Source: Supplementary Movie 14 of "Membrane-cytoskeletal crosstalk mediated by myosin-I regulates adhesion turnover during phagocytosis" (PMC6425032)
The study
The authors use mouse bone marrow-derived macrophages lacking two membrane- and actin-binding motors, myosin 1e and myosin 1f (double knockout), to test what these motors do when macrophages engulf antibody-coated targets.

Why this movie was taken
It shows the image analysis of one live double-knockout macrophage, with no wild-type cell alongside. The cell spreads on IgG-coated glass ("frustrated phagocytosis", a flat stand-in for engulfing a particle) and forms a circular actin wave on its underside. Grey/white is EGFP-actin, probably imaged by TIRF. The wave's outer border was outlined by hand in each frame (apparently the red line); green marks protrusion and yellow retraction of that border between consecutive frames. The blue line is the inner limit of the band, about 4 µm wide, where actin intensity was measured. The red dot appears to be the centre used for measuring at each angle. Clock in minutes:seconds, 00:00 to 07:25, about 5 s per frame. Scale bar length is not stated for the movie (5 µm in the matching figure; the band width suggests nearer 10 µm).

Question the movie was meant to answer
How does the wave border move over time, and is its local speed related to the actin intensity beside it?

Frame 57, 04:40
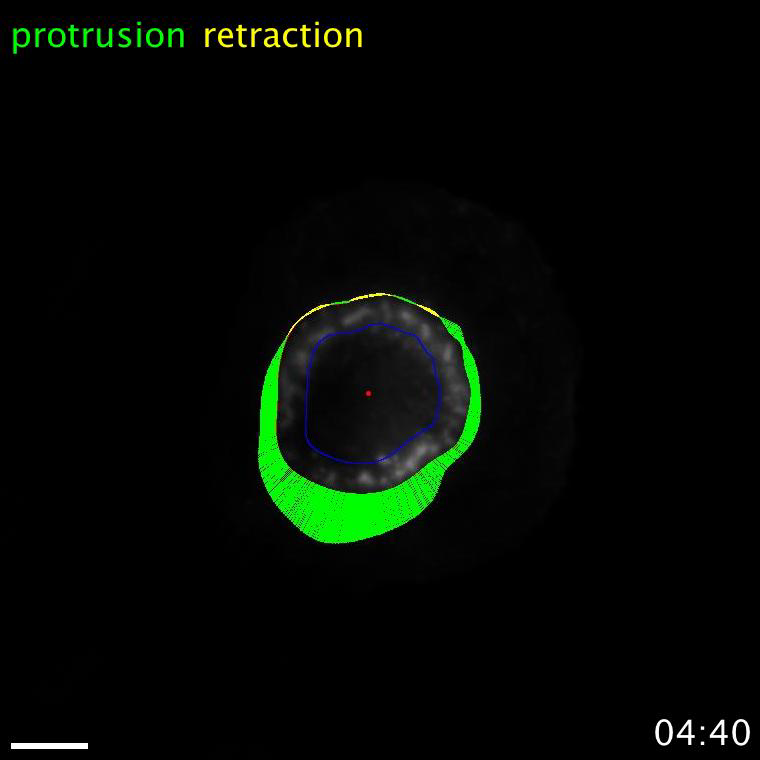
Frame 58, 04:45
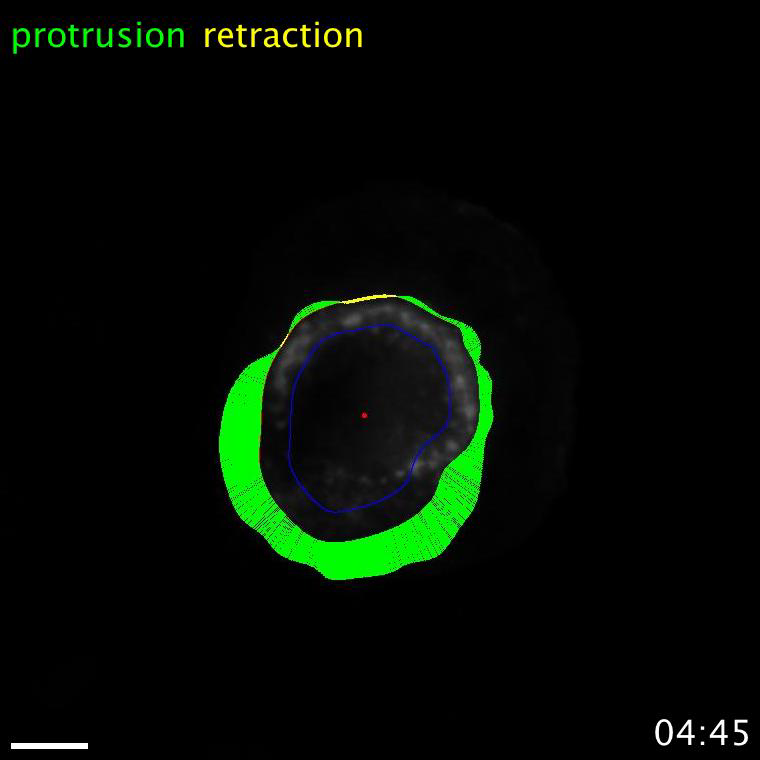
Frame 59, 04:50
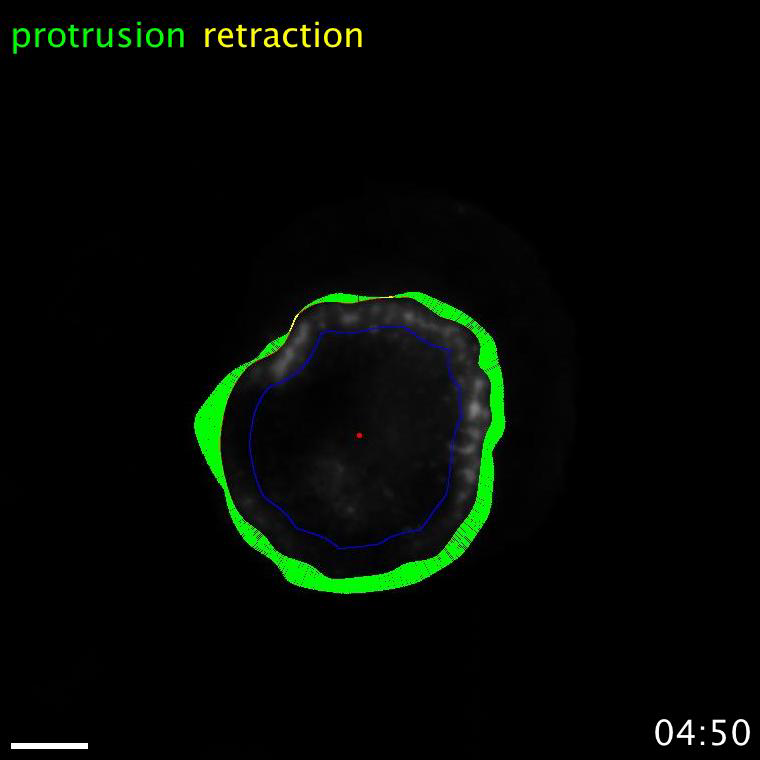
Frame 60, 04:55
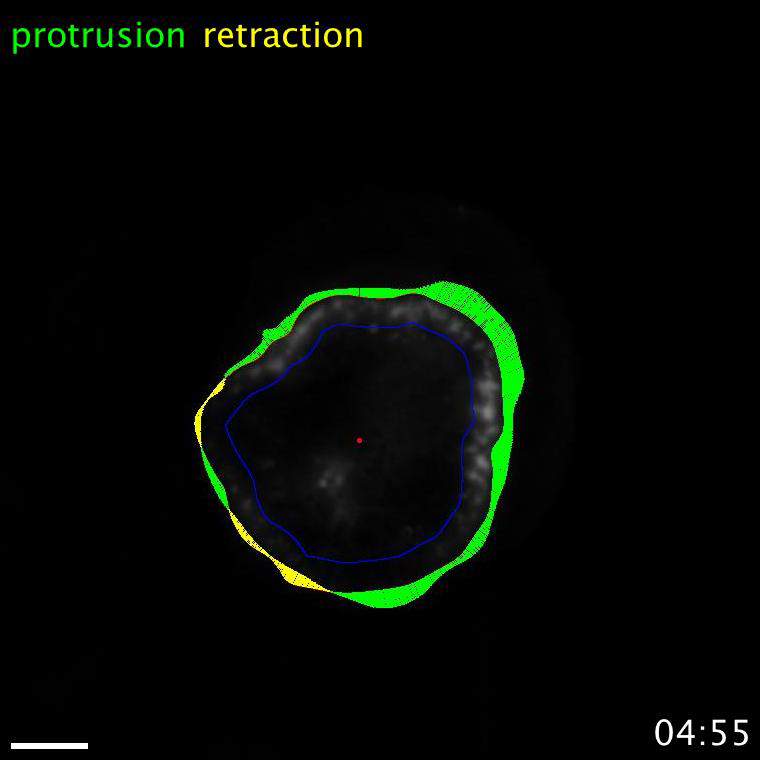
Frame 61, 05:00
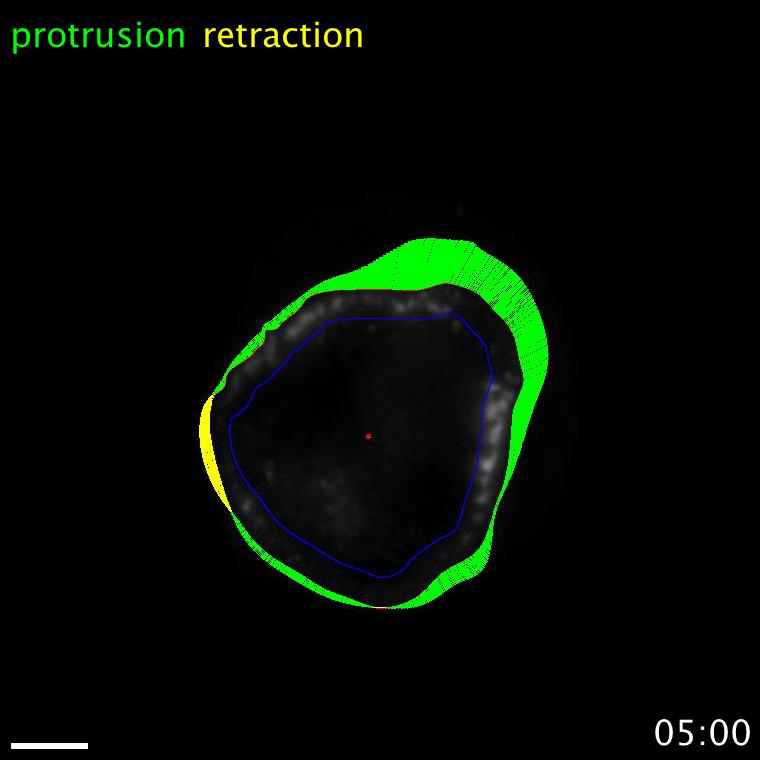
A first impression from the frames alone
The second outburst looks like one ignition that splits into two sideways-travelling fronts, one making most of a circuit of the ring. Seen: large outward steps begin lower-left (04:35), move to the bottom (04:40), then occupy both the left and the bottom/lower-right (04:45). The left branch becomes a bulge at 04:50 and stalls at 04:55 by the notch. The other branch appears on the right, then the upper-right shoulder (04:55-05:00), the top (05:05) and last the upper-left arc (05:10, with a trace at 05:15), next to where the first branch stopped. The notes treat these as two outbursts with handoffs. Inference: a single excitation may run along the ring at several µm/s in both directions, with most local outward motion being its passage. The first burst also shifted sideways, from top to right to lower right, in the opposite sense to the long branch here. Sideways propagation along an existing actin ring would be a different mode from outward travel of the ring. Expansion simply passing to sectors that still have free cell is the main alternative.

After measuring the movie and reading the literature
Actin ring burst spreads sideways both ways
In one widening event in one mutant macrophage, the actin ring did not expand evenly: a fast outward jump began at the lower left, spread both ways along the ring, weakened at a bright stretch on the right, and was followed about 10 seconds later by fast motion beyond it that swept over the top.

Whether one ignition circles the ring cannot be settled here: it would need imaging near 1 s, a signal reporter and more cells. What follows is one event in one double-knockout macrophage.

A macrophage on antibody-coated glass builds a ring of actin-rich adhesions on its underside. This ring shrank for minutes, then abruptly widened. Sideways order in that widening is real. Recovered outlines agree between frames within 1-2.5 pixels, against steps up to 58, and quiet frames never exceed 0.42 µm/s. At 04:35 about 50° of the lower left jumps outward. The fast sector is 199-309° five seconds later and 160-330° after another five, so it has widened both ways. The left branch ends near the upper-left arc. From 04:55 fast motion appears at 12-52°, passes over the top and ends near 109° at 05:10. Raw actin at the old ring position, independent of later outlines, disappears in much the same order, although 285-345° goes nearly at once and 75-90° is erratic.

One circuit or two bursts? Half-rise times run smoothly around the long branch (rank correlation 0.999), and the fixed-window actin loss is near-continuous past the right side. At a low speed cut (0.3 µm/s) the whole sequence is one connected event. At 0.5 µm/s and above it is two, parted by a bright right arc that only creeps and keeps its puncta. In the band following the border, the second event dims first at 30-40° and then on both sides, as a second origin would, but the fixed window shows no such origin. My simulation excludes only two bursts fixed in place, at one setting; two moving bursts were not simulated. I lean to two breakthroughs (about 50%) over one relay (about 36%).

Free room to the cell edge does not predict the order, though it may set where fronts stop. Ring radius and angular distance both fit and are confounded. The cause is untested.

The circuit repeats in 0 of 5 other movies. One RAW cell seems by eye to open several separate gaps; measurement failed. In this cell, 1 of 2 bursts showed two-way spread; the other shifted one way and was measured coarsely.

The paper prints these frames (Fig. 6g) but pools angle and time to argue that dense actin stalls the wave, which fits the lagging arc. Supplementary Fig. 10 was not viewed. Two-way lateral pulses are known in circular dorsal ruffles (PMC4289068), at 0.1-0.2 µm/s. What remains new is a faster single example in a ventral phagocytic ring.

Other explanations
1. One ignition and one relay, slowed through the bright right arc. About 36%. For: half-rise and fixed-window order; one connected event at 0.3 µm/s; burst 2 continues in the same direction and ends beside the first branch's end. Against: no fast motion at 337-360°, no halving of band actin there.

2. Sectors fire in order of free room to the cell edge. About 5%. Against: no correlation of half-rise with starting gap (rho 0.05; -0.18 without the uncertain left edge). For: the sector that never fired (130-150°) had smaller gaps, 8-10 µm, so room may set where fronts stop. The left-hand edge estimate is unreliable, because the outline later passes it.

3. Ring geometry or local actin sets the order. About 6%. Starting radius from a fixed centre (rho 0.90) and angular distance from the origin (0.85) both fit and cannot be separated on one off-centre ring. Starting actin does not predict the order (rho 0.18), although the first sector was among the dimmest.

4. Hand-outline artefact. About 3%. Against: fixed-window raw actin repeats most of the order and brightened images show the bright ring opening. For: the exact border in dim sectors depends on the operator.

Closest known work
Nearest, opened: PMC4289068, circular dorsal ruffles on fibroblasts. Circular kymographs show one initiation splitting into two lateral pulses, head-on collisions, a wave circling the nucleus, and fronts stalled near cell edges. Same: two-way sideways travel from a start. Different: dorsal ruffles at 0.1-0.21 µm/s. What is left as new: a single example of fast sideways order in the outward jump of a ventral phagocytic ring.

PMC12111861 (opened in passages), review of macrophage 2D phagocytic waves: rings expand and contract with a 166 s period, expansion 2.4 µm/min. Same structure; no sideways front in the passages read.

PMC2851664 (opened in passages), Dictyostelium circular ventral waves that vary in shape and change direction; no along-ring ignition in the passages read.

PMC5762918 (not opened; abstract opening), ultrafast cortical travelling waves in immune cells: a lead only.

PMC13142426 (not opened; abstract opening), myo1e/f and phagocytic podosomes.

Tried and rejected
Fill-based outline extraction failed and was replaced by polar extraction. Distance to the cell edge and starting actin density were rejected as full predictors of order. Switching from radial to normal displacement kept the two-event split at 0.5 µm/s and above, but at 0.3 µm/s the events join. The first burst was counted only as green area per sector about one fixed centre: it moves from about 60-90° towards 0-30° by frame 5, agreeing with the first reader's direction; its shape prevents finer timing. A statement in my first draft that fast sectors moved after losing their puncta was withdrawn: the two actin measures disagree on order. The Movie 5 kymograph failed and was not repeated.

